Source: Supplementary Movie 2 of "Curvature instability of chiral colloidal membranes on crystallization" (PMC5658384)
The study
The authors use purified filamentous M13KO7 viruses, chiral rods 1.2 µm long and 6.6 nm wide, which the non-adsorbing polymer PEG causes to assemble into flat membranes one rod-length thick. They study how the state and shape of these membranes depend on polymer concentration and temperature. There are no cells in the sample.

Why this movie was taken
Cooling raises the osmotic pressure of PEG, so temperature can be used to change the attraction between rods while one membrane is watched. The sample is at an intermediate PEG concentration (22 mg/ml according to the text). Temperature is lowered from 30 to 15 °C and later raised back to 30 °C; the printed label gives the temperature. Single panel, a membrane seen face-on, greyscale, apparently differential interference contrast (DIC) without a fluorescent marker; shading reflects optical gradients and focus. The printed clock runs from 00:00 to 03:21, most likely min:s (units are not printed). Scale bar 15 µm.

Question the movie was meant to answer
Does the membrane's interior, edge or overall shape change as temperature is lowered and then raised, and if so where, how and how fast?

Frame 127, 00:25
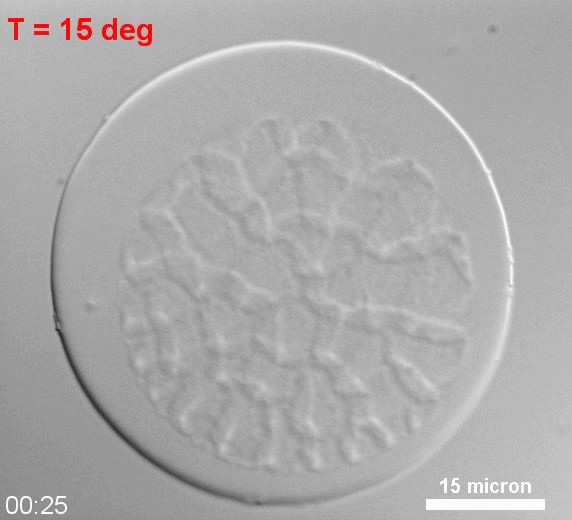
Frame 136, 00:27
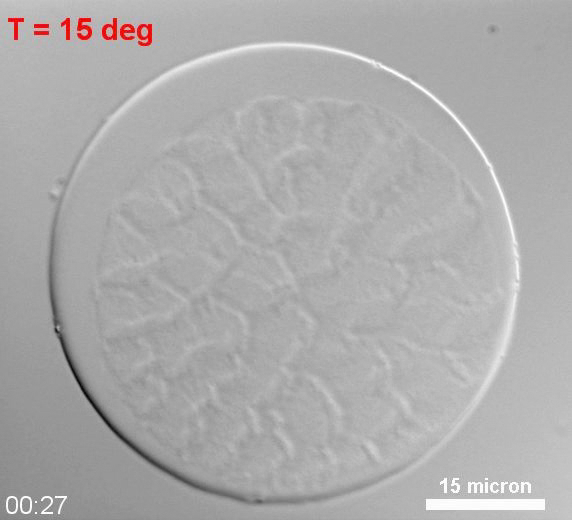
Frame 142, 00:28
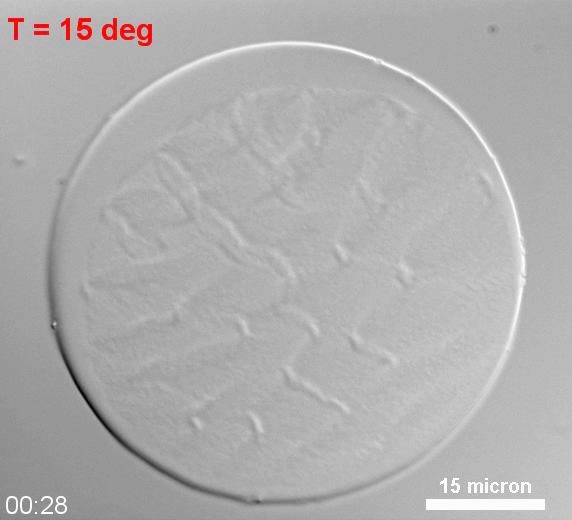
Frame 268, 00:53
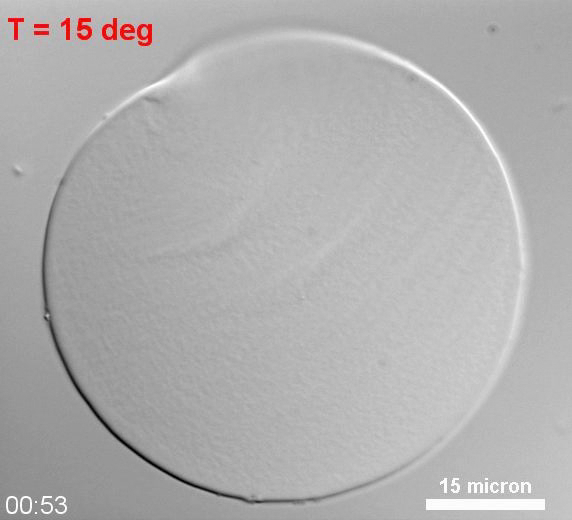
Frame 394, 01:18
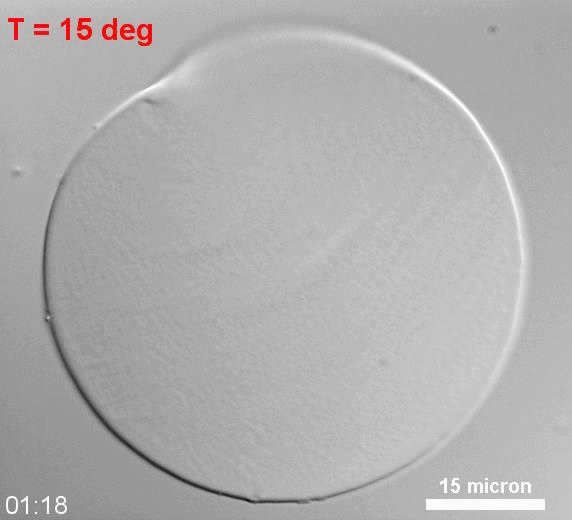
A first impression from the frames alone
Melting retraces ordering in reverse: the last region to order melts first, and the first region to order melts last. Ordering starts at an off-centre speck. The last fluid survives on the far side, where the kink forms. About 80 s after the label changes to 30 °C, the first clear melting opens inside that former kink, and the last lattice remnant disappears beside the original speck, a few micrometres from the disc centre. Uniform edge melting would start all around the rim and end at the centre. A plausible chain is that an off-centre nucleus sets where the last fluid is enclosed, which leaves a strained or defective sector that melts first and pushes the surviving core back toward the nucleus. If so, the solid stores its growth history and defects guide melting. The alternatives are coincidence in one disc, uneven heating, or the speck itself stabilising lattice.

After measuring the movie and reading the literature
Virus membrane melts roughly opposite to freezing order
In the one virus-rod membrane filmed through a full cycle, freezing started at a tiny particle that was already there and ended at the far rim, and on warming the first clear fluid opened at that rim while the last solid vanished about 1.5 µm from the particle, though also only about 2.3 µm from the disc centre.

One disc of virus rods was filmed through one freezing and melting cycle, so whether melting regularly retraces freezing cannot be tested here: none of the five other movies opened melts the disc it freezes. What follows is 1 of 1.

Freezing began on something already present. A small particle sits 3.7 µm from the disc centre from the first frame; lattice appears on it at frames 43-45 and stays centred on it within 0.8 µm. In Movies 5-7, 9 of 9 nuclei arise at specks visible beforehand, some matched by eye; Movie 4 is borderline, and some detected specks never seed. Seeding by impurities is well known. Growth from an off-centre seed must reach the opposite rim last: widest gap 120°, predicted 117°. The kink forms there, as in Movie 4, and the paper's Supplementary Fig. 7 draws the same crescent of last fluid.

On warming, clear fluid first opens as a crescent in that sector, at about 02:48-02:51. At frame 881 the gap is 10.3 µm against at most 3.1 opposite. With four thresholds and two assumed centres the widest gap lies at 120-140° in all 24 measurements up to frame 905. This is the solid part of the finding. One gap remains: texture cannot rank the top sector, where the rim is out of focus. Afterwards the far-sector front is not faster than the opposite one, which speaks for a head start over a lasting heat gradient; a transient gradient is not excluded.

The last remnant is weaker evidence. Its centroid is a median 1.35-1.55 µm from the particle and 2.29-2.46 from the disc centre, nearer the particle in at least 11 of 12 frames. But those frames are one object, it is never centred on the particle, and particle and centre are so close that ordinary edge-in melting would end almost there. The freeze-melt correlation (-0.89) adds nothing over plain distance from the disc centre (-0.91), although distance from the particle does better (-0.965). The only other melting, Movie 9, ends near its own centre.

Seen: the order of events. Inferred: that the kink's strain or defects cause the early melting, and that this moves the end point. Defects are known to start melting in colloidal crystals. The paper says only that melting is reversible. Left as new is the comparison of melting and freezing order, in one disc.

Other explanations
1) Plain edge-in melting, ending near the disc centre, with the first sector by chance (about 0.2). For: the particle is only 13% of the radius from the centre and the last remnant lies between the two; Movie 9 melts inward to near its centre and rim specks do not hold its last solid. Against: the gap is clearly lopsided at first at every threshold.

2) Uneven heating (about 0.15). For: only a label gives temperature; the early lopsidedness is what a transient gradient would give. Against: from frame 893 to 917 the far-sector front is not faster (4.5 µm at 120° against 7.7 at 300°; about 6.5 against 7.0 with the lowest threshold). The 'slower' reading depends on threshold, so only 'not faster' is kept. A transient gradient is not excluded.

3) The particle stabilises lattice (about 0.05 alone). For: it seeded the lattice and touched the last remnant. Against: the remnant centroid sits 1.0-2.3 µm off it.

4) Focus or tilt. The crescent itself is seen directly as a smooth band with a sharp inner boundary; the exact first frame and the top sector are uncertain.

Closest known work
Nearest opened: PMC5658384 (source): same membranes, nucleation, off-centre freezing crescent (Supplementary Fig. 7), edge fluid layer, reversible melting. Left as new: the melting order set against the freezing order in one disc, and nuclei coinciding with visible specks.
PMC8948282 (opened): colloidal crystals premelt at triple junctions under uniform heating; cites earlier premelting at defects (Alsayed 2005, not opened). Same: existing defects decide where melting starts. Differs: 3D microgel spheres, no free disc, no freezing history.
PMC4479005 (opened): seeds and impurities start colloidal crystallisation, then impede it. Same: particle-seeded nucleation. Differs: spheres in 3D, no melting back toward the seed on warming.
PMC10022898 (not opened): surface premelting of colloidal glasses. PMC5316836 (not opened): melting and freezing of single bismuth nanoparticles.
No search hit described retracing in a colloidal membrane; the search covers openly licensed titles and abstracts only.

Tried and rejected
The view_frames gain saturated most of the disc; replaced by background-subtracted montages. A first segmentation was captured by a dust spot and debris; replaced by a largest-component version, then varied over threshold and assumed disc centre. Circle fits are poor while the disc is buckled (residual 4-14 px). The freeze-melt correlation of -0.89 was rejected as evidence by itself, since any centre-out and edge-in pair gives a similar value. My first statement that the far-sector front is slower was narrowed to 'not faster' after a check. The peak finder picks ridges on late frames of Movie 6 and its mask misses the upper-left speck there, so those nuclei were matched by eye.

